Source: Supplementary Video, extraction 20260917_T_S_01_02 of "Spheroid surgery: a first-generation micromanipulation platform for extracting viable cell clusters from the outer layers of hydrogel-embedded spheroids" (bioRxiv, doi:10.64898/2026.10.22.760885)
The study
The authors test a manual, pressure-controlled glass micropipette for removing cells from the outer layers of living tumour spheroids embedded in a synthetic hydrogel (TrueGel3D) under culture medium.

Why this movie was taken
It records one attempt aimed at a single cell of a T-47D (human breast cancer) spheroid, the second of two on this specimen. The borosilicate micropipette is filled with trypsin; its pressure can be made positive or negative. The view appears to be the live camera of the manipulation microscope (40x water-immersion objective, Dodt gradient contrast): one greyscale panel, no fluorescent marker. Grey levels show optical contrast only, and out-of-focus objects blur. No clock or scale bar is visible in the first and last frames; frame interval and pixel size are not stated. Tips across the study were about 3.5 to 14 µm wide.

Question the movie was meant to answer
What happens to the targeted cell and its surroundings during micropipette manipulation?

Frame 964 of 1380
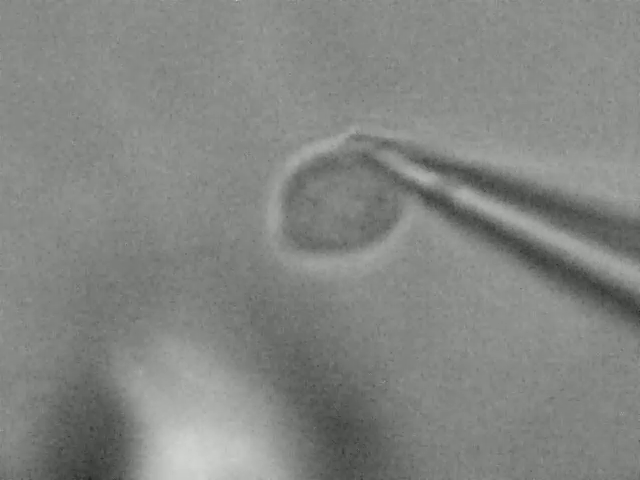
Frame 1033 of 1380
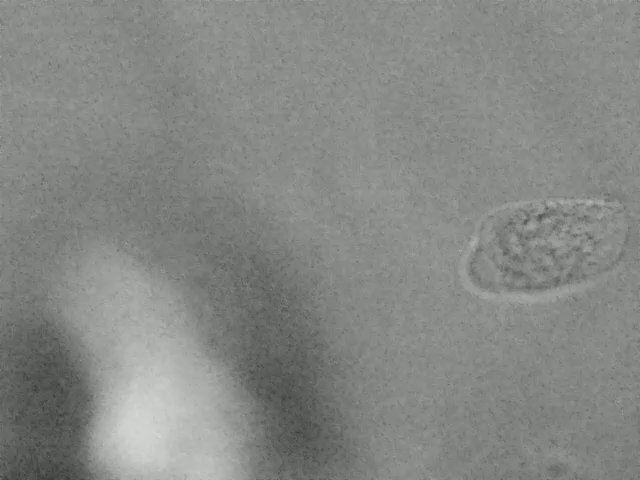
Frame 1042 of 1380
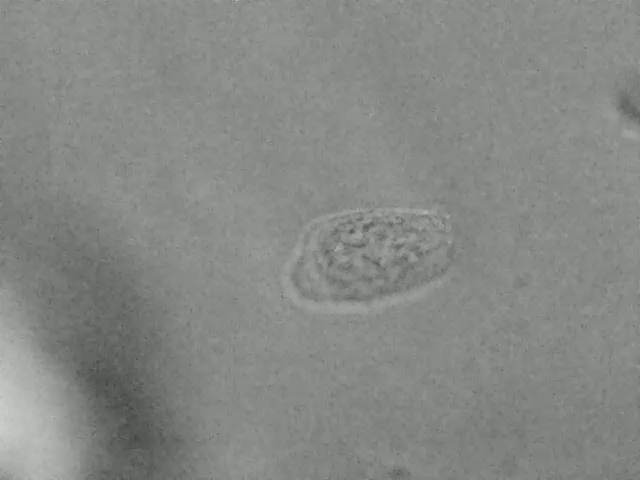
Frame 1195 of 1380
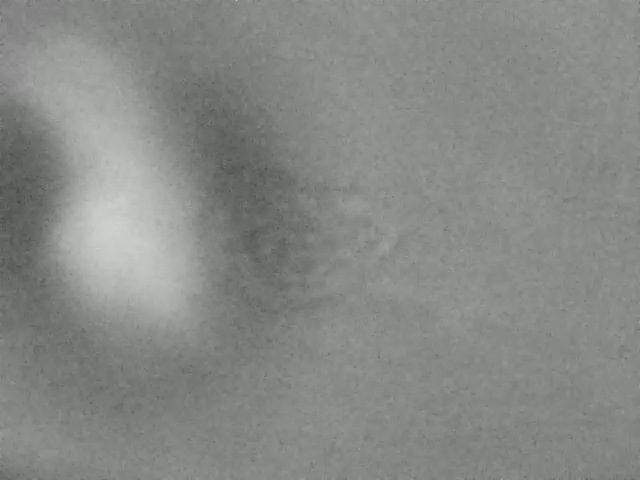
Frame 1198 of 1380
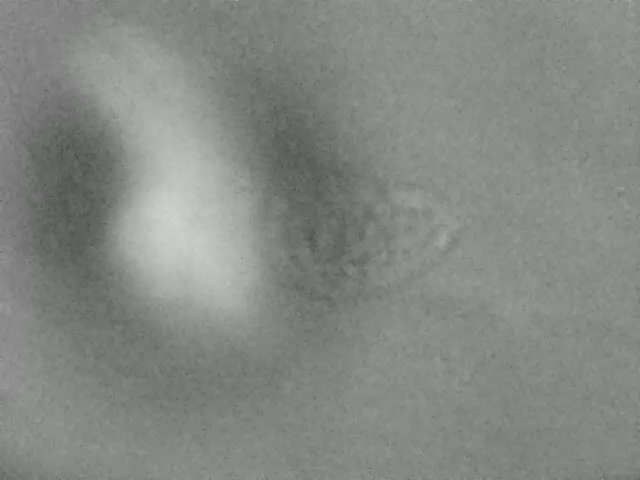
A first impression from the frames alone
The freed cell becomes a larger, fainter, coarse-grained outline, possibly by flattening or membrane failure. Seen: at 1042 the cell has a continuous rim with a halo. At 1102 and 1141 the rim is broken and low in contrast and the projected outline is larger, yet granules are resolved and look coarse and well separated. At 1259 only a faint granular patch remains. Known: a thin or permeabilised cell loses rim contrast because its refractive index or thickness comes closer to that of medium, and trypsin exposure plus mechanical load can injure membranes. Inference: resolved granules with a weak rim are not fully explained by simple defocus, so flattening against a surface, swelling or leakage deserve testing. Focus on the cell's top or bottom surface could still give the same look. This bears directly on whether removal leaves a usable cell.

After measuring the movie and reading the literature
Freed cancer cell's outline fades, grains stay sharp
In one filmed breast-cancer cell, the bright outline faded to less than half after the pipette let go while its inner grains stayed sharp; the paper's own dye test found this cell leaky at first imaging, but the film cannot show that the leak caused the fading.

What cannot be tested comes first. The film has no dye, no z-stack and no thickness, so it cannot show why the cell faded, and I could not prove that the last object in the film is the same cell.

A single T-47D cell was pulled off its spheroid, carried through hydrogel on a glass tip and let go. The first reader saw it become a larger, fainter, grainy outline and asked whether it had flattened or leaked.

In this one cell the fading is real. Among sampled frames with sharp granules, rim amplitude was 22-26 in 3 of 3 at 1015-1021, 16-18 in 4 of 4 at 1033-1051, and 10-12 in 4 of 4 late frames (1114, 1117, 1249, 1252), against 3.6-4.0 for empty gel. From 1018 to 1252 granule texture fell only 12%. The loss starts before the stated window. Other parts need correcting: area rose by about 9-25% depending on mask and not steadily, coarseness varies with focus, and frame 1259 is motion smear.

Several measurements count against leakage as the cause. An intact, dye-negative doublet in sharp focus has the same rim-to-granule ratio, though a smoother outline. Blurred cells in another E+ movie are as pale as the faded cell. The sibling single cell, also dye-positive, kept a bright rim to frame 831 and only looks pale afterwards. So measured fading occurs in 1 of 2 dye-positive single cells, and a weak rim is neither necessary nor sufficient for a leaky membrane.

A compact object with a good rim appears at 1282-1378. If it is the same cell, the faded look was partly geometric. No cell is seen at 1264-1276 and the position shifts by about 500 px relative to the background.

The paper answers the practical question. It lists this attempt as E-, DRAQ7-positive at 0 h, and says single-cell membranes were probably compromised during extraction or release. None of its four figures shows this cell; Fig. 3e,f shows similar grainy patches beside bright-rimmed HeLa cells, without comment. Outline loss in necrosis is known elsewhere (PMC12384366).

Best reading, inferred, about 50%: membrane failure with loss of refractive contrast, helped by stretching in the gel. Focus on the cap of a stretched cell (27%) and stretching alone (18%) remain open. What is left as new is one cell's optical time course, suggesting but not showing that damage became visible after release. Dye present during removal, with repeated z-stacks over several cells, would test it.

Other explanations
(1) Focus on the cap of a tilted or stretched cell, rim out of focus: about 27%. For: focus changes throughout, granule sign reverses, one side of the boundary stays crisp at 1144-1165, a bright-rimmed object appears later. Against: none of 16 sampled frames from 1102 to 1252 recovers the rim.
(2) Stretching or flattening with the membrane intact at that time: about 18%. For: elongation, and a modest area rise that constant volume could allow (not measured). Against: an intact doublet stretched to 81x26 um keeps a smooth outline, solidity 0.96. May contribute in any case.
(3) Osmotic swelling as the main process: about 5%; area is not monotonic, thickness unknown.
(4) Motion smear: explains 1246 and 1255-1258 only, not the 4 sharp late frames.
IDENTITY OF THE LATE OBJECT, same cell about 55%. For: Note 1 says only one cell was visible after release, similar pointed right end, operator dwells on it. Against: no cell seen at 1264-1276, about 500 px shift relative to the blurred background, registration only 0.79 at 1285. A fast leftward jump at 1174-1180 with the background static shows such moves occur, but also that the track has a one-frame gap at 1177.

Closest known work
Nearest: the source preprint (opened), same cell, membrane compromise shown by dye. Left as new: only the optical time course of this one cell.
PMC12384366 (opened, passages): ethanol necrosis of HeLa; outline gradually disappears, reflectivity falls, contents leak. Same: outline loss with rupture. Differs: chemical injury, adherent cells, full-field OCT, minutes to hours.
PMC8821584 (opened, passages): label-free live/dead from quantitative phase images. Same principle; differs: trained network, no pipette injury.
PMC2958835 and PMC7331589 (glass-pipette or capillary handling of single cells): search abstracts only, not opened.

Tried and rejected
Rim/texture ratio as a stand-alone marker: intact doublet scores the same. Blurred-body darkness as a marker of leakage: E+ cells in 20260901 are as weak, and values at 1183-1210 are spoiled by the background blob. Absolute comparison between movies: mean level 136 vs 98, noise 1.7 vs 0.23. Steady swelling: area not monotonic. Frame 1259 as endpoint: smear. Matching movie areas to Table 1: different modality and contour rules. Linking 1261 to 1285 by registration: failed. A check motion output was empty from a loop error, rerun as a check. Automatic masks before 952 caught other objects and were not used; some masks at 1225 and 1165 are ragged. Sibling frames after 831 were truncated in the printout, so its late pallor is by eye only.

